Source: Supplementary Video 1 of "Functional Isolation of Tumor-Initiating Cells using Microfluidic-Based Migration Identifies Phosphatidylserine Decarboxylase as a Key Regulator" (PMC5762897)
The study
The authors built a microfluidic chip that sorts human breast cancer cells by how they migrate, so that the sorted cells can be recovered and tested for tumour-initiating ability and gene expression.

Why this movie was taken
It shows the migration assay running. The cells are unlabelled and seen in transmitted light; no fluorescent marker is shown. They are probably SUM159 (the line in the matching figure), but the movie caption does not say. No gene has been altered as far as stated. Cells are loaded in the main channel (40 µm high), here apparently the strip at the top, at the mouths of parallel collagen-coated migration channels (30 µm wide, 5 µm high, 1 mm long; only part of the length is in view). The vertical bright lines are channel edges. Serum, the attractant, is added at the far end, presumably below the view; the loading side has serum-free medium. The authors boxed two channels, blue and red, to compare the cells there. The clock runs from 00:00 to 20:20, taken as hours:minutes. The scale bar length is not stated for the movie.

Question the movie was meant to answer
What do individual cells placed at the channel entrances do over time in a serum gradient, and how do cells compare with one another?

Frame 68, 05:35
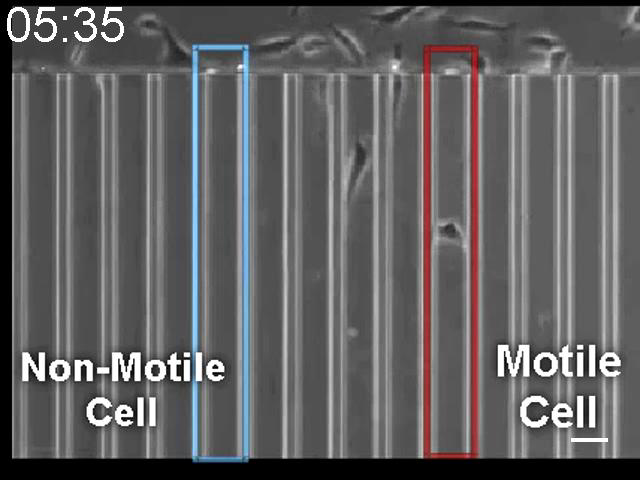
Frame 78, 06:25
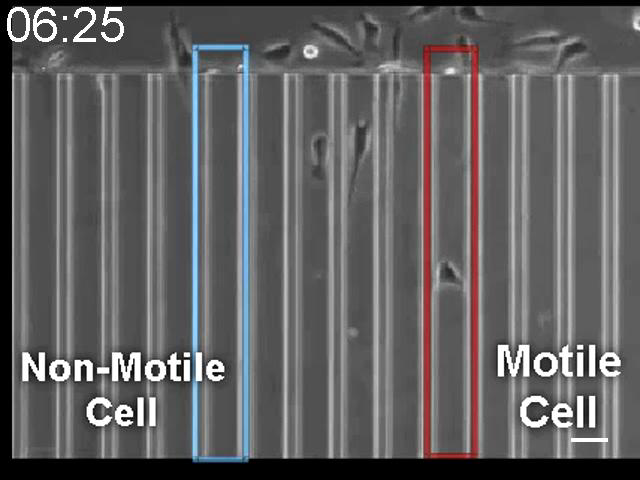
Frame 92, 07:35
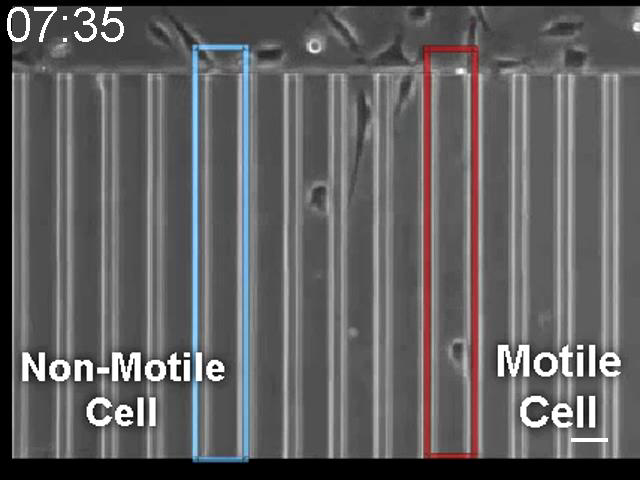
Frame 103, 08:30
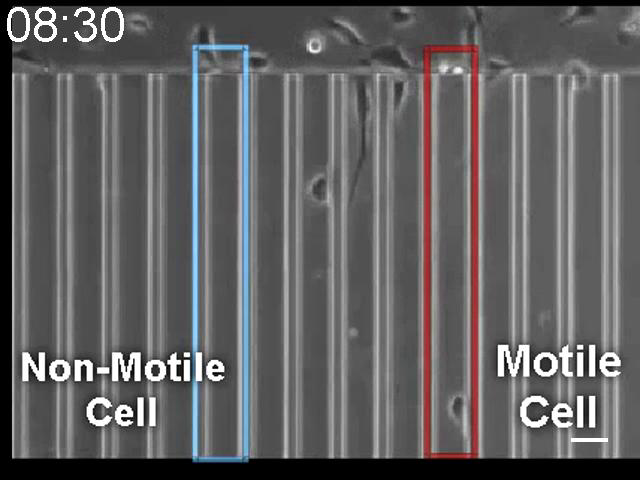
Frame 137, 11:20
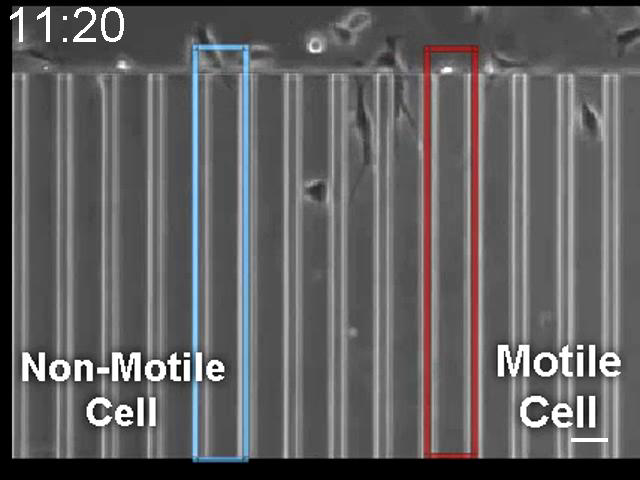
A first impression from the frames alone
One adhesion site at the serum-side tip holds for about 6.5 hours, and the returning cell regrows along the same fibre. Seen: the thin serum-side tip stays at nearly the same depth from about 05:10 to about 11:35. Meanwhile the dark body slides back to the mouth (about 08:30) and then thickens serumward again along the same line. When the body returns (14:30-15:40), its front pauses near that old tip depth before passing it. The notes follow the tip only to about 08:30 as an anchored rear. Inference: the tether is a long-lived retraction fibre that stores the cell's previous position and biases re-polarisation, so the reversal is elastic or guided rather than a lost gradient response. From other work, retraction fibres stay adherent and can guide respreading. An adhesion lasting this long would be unusual for an ordinary focal adhesion.

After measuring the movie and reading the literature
Retreating cancer cell stays tethered for seven hours
One breast cancer cell that backed out of a narrow channel stayed joined for about seven hours by a thin thread to the spot its front had reached, but when it came back its new front left the thread halfway and went along the other side of the channel.

The tests that would settle cause, cutting the thread and labelling its adhesion, cannot be run on this movie, and everything about the tether rests on one cell. What can be tested goes half for the first reader and half against.

The cell moves serumward, turns back to the mouth, and later returns. As it retreats, a thin line stays from the body to a place beside the left wall where its front had been. The line's end was found in 83 of 83 frames from 05:15 to 12:05, near row 198. Because the file repeats frames, the fairer count is 39 of 39 frames in which that area was redrawn. The same detector gave no hits in 40 frames before the cell came, 15 frames after the thread went, and 59 frames on the opposite side. The thread is faint: with nearly twice the threshold it is found in 69 of 83, and the end reads four rows shallower. It swings about its end late on, as a held strand would. That it is held by adhesion, and by one adhesion, is inferred.

The return does not follow the thread to its end. The line has a bend about two-thirds of the way along in 6 of 6 measured frames from 98 to 121; the fit is weak in frames 124-129 and clear again later. Below the bend the new process advances on the opposite side, 12-18 px away, while the thread fades by about 12:15. The front passes the old tip depth at about 14:20, and the body covers the old tip place only at about 15:55. It dwells near the old depth for 45 minutes, but for about as long at two shallower depths.

The simplest account is a stuck front corner that became a tail, followed by new polarisation toward serum. The thread was still attached when the body began to return, so a weak early bias remains possible. Against need for a thread, five other withdrawals in the two other movies showed none, and at least four extended serumward again; these were mostly protrusions rather than whole bodies, and coarsely sampled.

The paper reports no tethers or reversals; its migration figures and supplements plot distances or show other cells. Fibres that persist and guide respreading after division, adhesion structures lasting hours, tracks lasting days and footprint-guided reversals are published. What remains is one clear example of a known structure, with the guidance claim not supported by the path.

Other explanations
1. The fibre guides or elastically pulls the cell back (the reader's reading): 0.08. For: the thread is still attached when the body starts serumward again (about frame 124), and the line is shared down to the bend. Against: the new front leaves it and takes the other side; the thread is gone by frame 148, two hours before the front passes row 200; progress is stepwise, not recoil; at least 4 of 5 other withdrawals resumed with no visible thread.
2. Response to serum alone drives the return: about 0.6. For: net movement in the device is serumward. Against: it does not explain the retreat. No gradient measurement or gradient-free movie, so untested.
3. Deposited footprint, preference for ground visited before: about 0.2. The return is over visited ground, but the cell continued about 95 px beyond the old limit with no special stop. Untested.
4. Compression remnant, scratch or drift: under 0.03; found in 39 of 39 redrawn frames, 0 of 40 before and 0 of 15 after.
5. A second cell took over at the mouth: about 0.07; not excluded without a label.

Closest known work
Nearest: PMC7614879 (passages read): retraction fibres tethered at their tips persist through mitosis and guide daughter cells to respread along them. Same: fibre as memory of a former position. Different: division, not migration reversal; here the new front left the fibre.
PMC8257581 (passages read): single MDCK cells on one-dimensional tracks reverse and revisit ground because of long-lived footprints. Different: deposited matrix, no attached thread, no serum gradient.
PMC10920918 (passages read): retraction fibres are alphaV beta5 non-canonical adhesions; kymographs of adhesion structures cover 3 h and 370 min. Different: not a single fibre of a reversing cell.
PMC10431708 (passages read): tracks from fibroblast retraction fibres stay for days and guide MDA-MB-231 cells. Different: left by another cell type.
Left as new: only the sequence in one cell, old front held as a tail through a full retreat, then abandoned on the return. I did not find that sequence printed.

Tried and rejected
Special pause at the old tip: rejected, equal dwells at two shallower depths. Scratch, drift, frozen compression block: rejected by empty-time, opposite-side and redrawn-frame controls. Single straight line: rejected for frames 98-121 and 133-145, but weak in 124-126. Frame 96 column trace jumped (residual 383) and was not used. Threshold 3 rejected because of false hits. Tether in other withdrawals: 0 of 5. An earlier statement that neighbours are untethered was dropped: their tails were not measured.

